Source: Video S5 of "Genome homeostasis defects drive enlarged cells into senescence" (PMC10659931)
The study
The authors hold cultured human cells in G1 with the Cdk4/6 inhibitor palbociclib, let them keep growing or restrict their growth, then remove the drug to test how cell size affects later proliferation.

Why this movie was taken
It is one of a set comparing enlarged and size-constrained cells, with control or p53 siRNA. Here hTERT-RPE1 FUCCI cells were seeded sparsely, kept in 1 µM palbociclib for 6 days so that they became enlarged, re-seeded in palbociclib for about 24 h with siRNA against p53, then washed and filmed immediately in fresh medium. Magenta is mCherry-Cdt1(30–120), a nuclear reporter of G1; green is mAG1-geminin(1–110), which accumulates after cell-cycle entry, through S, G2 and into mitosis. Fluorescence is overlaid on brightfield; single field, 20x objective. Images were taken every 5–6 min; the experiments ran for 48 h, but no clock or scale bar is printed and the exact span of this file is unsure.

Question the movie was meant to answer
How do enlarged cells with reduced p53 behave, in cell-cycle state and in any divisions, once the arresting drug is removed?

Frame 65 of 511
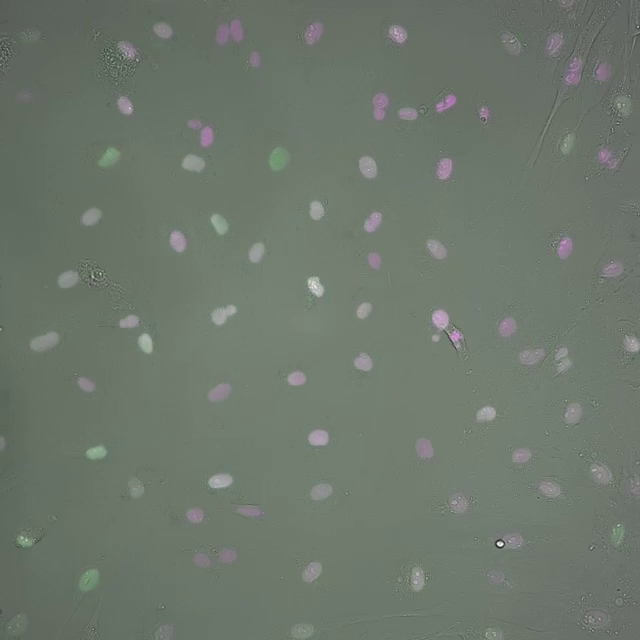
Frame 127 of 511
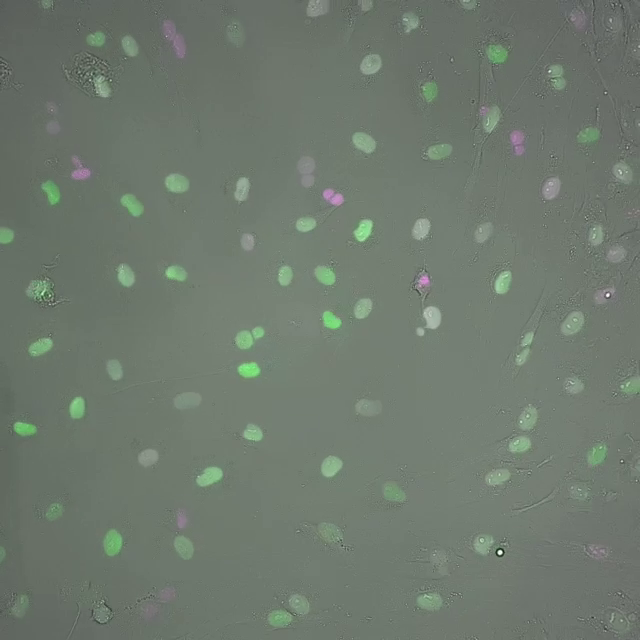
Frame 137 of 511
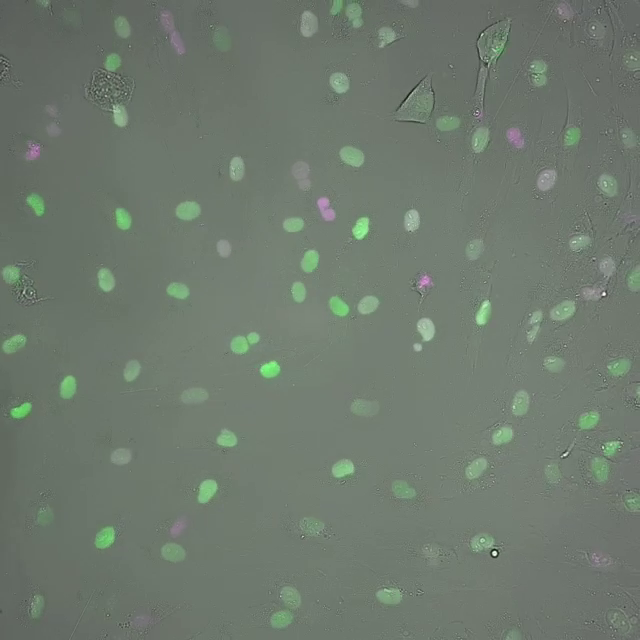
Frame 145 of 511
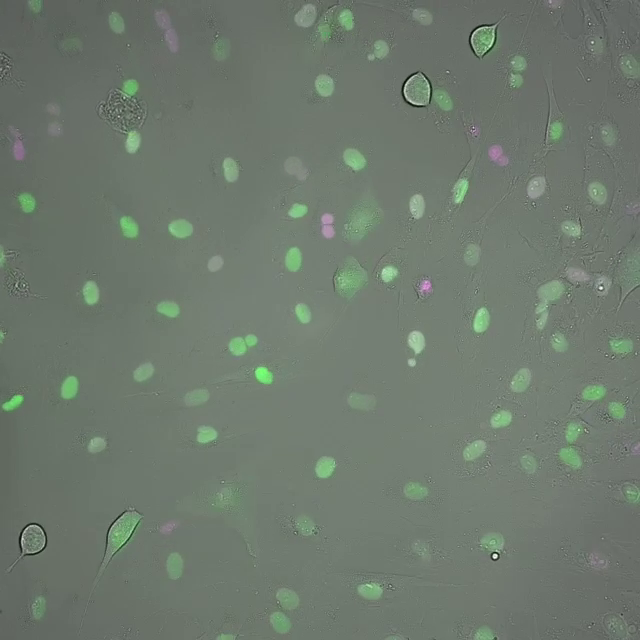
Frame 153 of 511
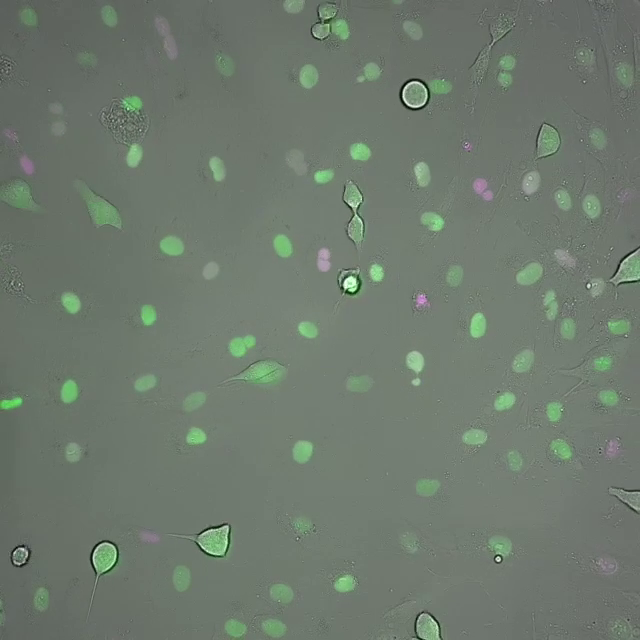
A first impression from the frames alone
The micronucleated cell is the one that becomes the central long-arrested sphere. The notes treat the satellite-bearing nucleus and the central sphere as separate stories, but the positions connect them. The nucleus and satellite are bright in geminin at 187-190, empty at 195, and a geminin-rich round cell occupies the same place at 205, 209, 219 and onward. It stays round until about 346, roughly 150 frames or 12.5-15 h, then flattens without a visible furrow. A visible nuclear defect before release therefore preceded one of the two longest mitotic blocks. A damaged or under-replicated chromosome or extra centrosomes could keep the spindle checkpoint on; this is inference. The other long-arrested sphere seems to come from an ordinary single oval nucleus, so a satellite is not required.

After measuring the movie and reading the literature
Micronucleated cell stalls half a day in mitosis
One enlarged cell that already had a small extra nucleus when the drug was removed later stayed rounded in mitosis for about 14 hours and came out without dividing, but four of the five cells with extra or paired nuclei that we followed took a usual time, and the other very long block came from a cell with a single plain nucleus.

Enlarged RPE1 cells with p53 depleted were released from a Cdk4/6 block and filmed. The claim is that one nucleus with a small satellite became the central cell that stayed round for many hours. For that one cell it is correct. The satellite is present in frame 1. In consecutive frames both bodies condense, both release geminin into one cytoplasm at frame 195, and the cell rounds in place. It stays round to about 345, keeps its geminin, then spreads without a furrow while geminin falls. If 48 h fills 511 frames, the block lasted about 14 h. A lobed Cdt1-positive area later lies at that spot, which fits slippage, but chromosomes were not labelled.

Whether the satellite had any part in the block is untested. It would need labelled chromosomes and centrosomes and many micronucleated mitoses. The count available does not support it. Of five cells with a satellite or paired nucleus before mitosis, one was blocked; the other four took 8-21 frames. Of seventeen without an obvious satellite, one was blocked and sixteen took roughly 10-32 frames. The difference is not significant (p=0.41), and a modest effect could be missed. The second blocked cell matters most: followed back to frame 1, it had a single oval nucleus with no satellite, and it ended by blebbing and shrinking. So in this movie a satellite was neither sufficient nor necessary for a long block.

Some results lean the other way. Only two cells had an unequal satellite visible in frame 1, and one is the blocked cell. Both left mitosis without a visible furrow. Cell h, whose satellite is seen from frame 124, also had no clear equal furrow. Division failure is common in this condition (Fig 2G), so this is not evidence of a specific effect, but it matches the raised cytokinesis failure published for micronucleated PtK1 cells.

In the four other movies the detector found no round cell beyond 19 frames. There is one field per condition, and satellite cells there were not followed, so that is a statement about long spheres only.

The source paper already reports longer, failing mitoses in these cells. Its plotted durations stop near 320 min, so this block is beyond the plot. Figs S1 and S2 score binucleate, fragmented or micronucleated nuclei only as outcomes.

Verdict: real observation, correct lineage, unusual duration, no support for the satellite as the cause.

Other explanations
1) The satellite's DNA caused the block: about 12%. Against: four comparators not long; long block without satellite in sphere 2; published work suggests micronuclear chromosomes may signal weakly to the checkpoint. For: the one cell, and no furrow in 2 of 2 strict satellite cells.
2) Extra centrosomes or tetraploidy from an earlier failed division caused both satellite and block: about 10%, untested; paired-nucleus cell L furrowed after about 12 frames.
3) Not mitosis but a detached or dying rounded cell: about 2%. Against: geminin release at 195, sustained geminin, re-spreading and geminin loss. The other sphere did bleb and shrink.
4) Identity swap: about 1%; consecutive frames exclude it.
5) Phototoxicity adding to the delay: not excluded for one cell; 16 measured neighbours under the same light finished within about 32 frames.

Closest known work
Nearest: PMC10659931 (opened), same cells and condition; prolonged failed mitosis with slippage and fragmentation. Left as new: one (and a second, satellite-free) block far longer than any plotted, and that one of them had a satellite at release. PMC6505630 (opened, passages): PtK1 micronucleated cells followed through the next mitosis; more missegregation and cytokinesis failure, and suggested weak checkpoint signalling by the micronuclear chromosome; agrees with our satellite cells failing to furrow, does not describe a block of many hours in the passages read. PMC8922273 (opened, passages): palbociclib release gives replication stress and abnormal mitosis with micronuclei or fragmented nuclei as outcomes; no pre-existing-satellite test in the passages read. Searches: checks.

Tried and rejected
Identity swap (rejected). Duplicate frames (none). Automatic track of the focus cell before frame 118 (moved to the neighbour; visual strip used). Backtrack of h in a check before 160 followed another cell and was replaced by a check, which holds to about 124. Paired nuclei b and c from frame 1 were lost or left the field and are not counted. Earlier Fisher test used 18 controls (p=0.40); the counted number is 17 (p=0.41). A check printed nothing and was rerun as checks. Second mitoses of multilobed cells left out as a different question.

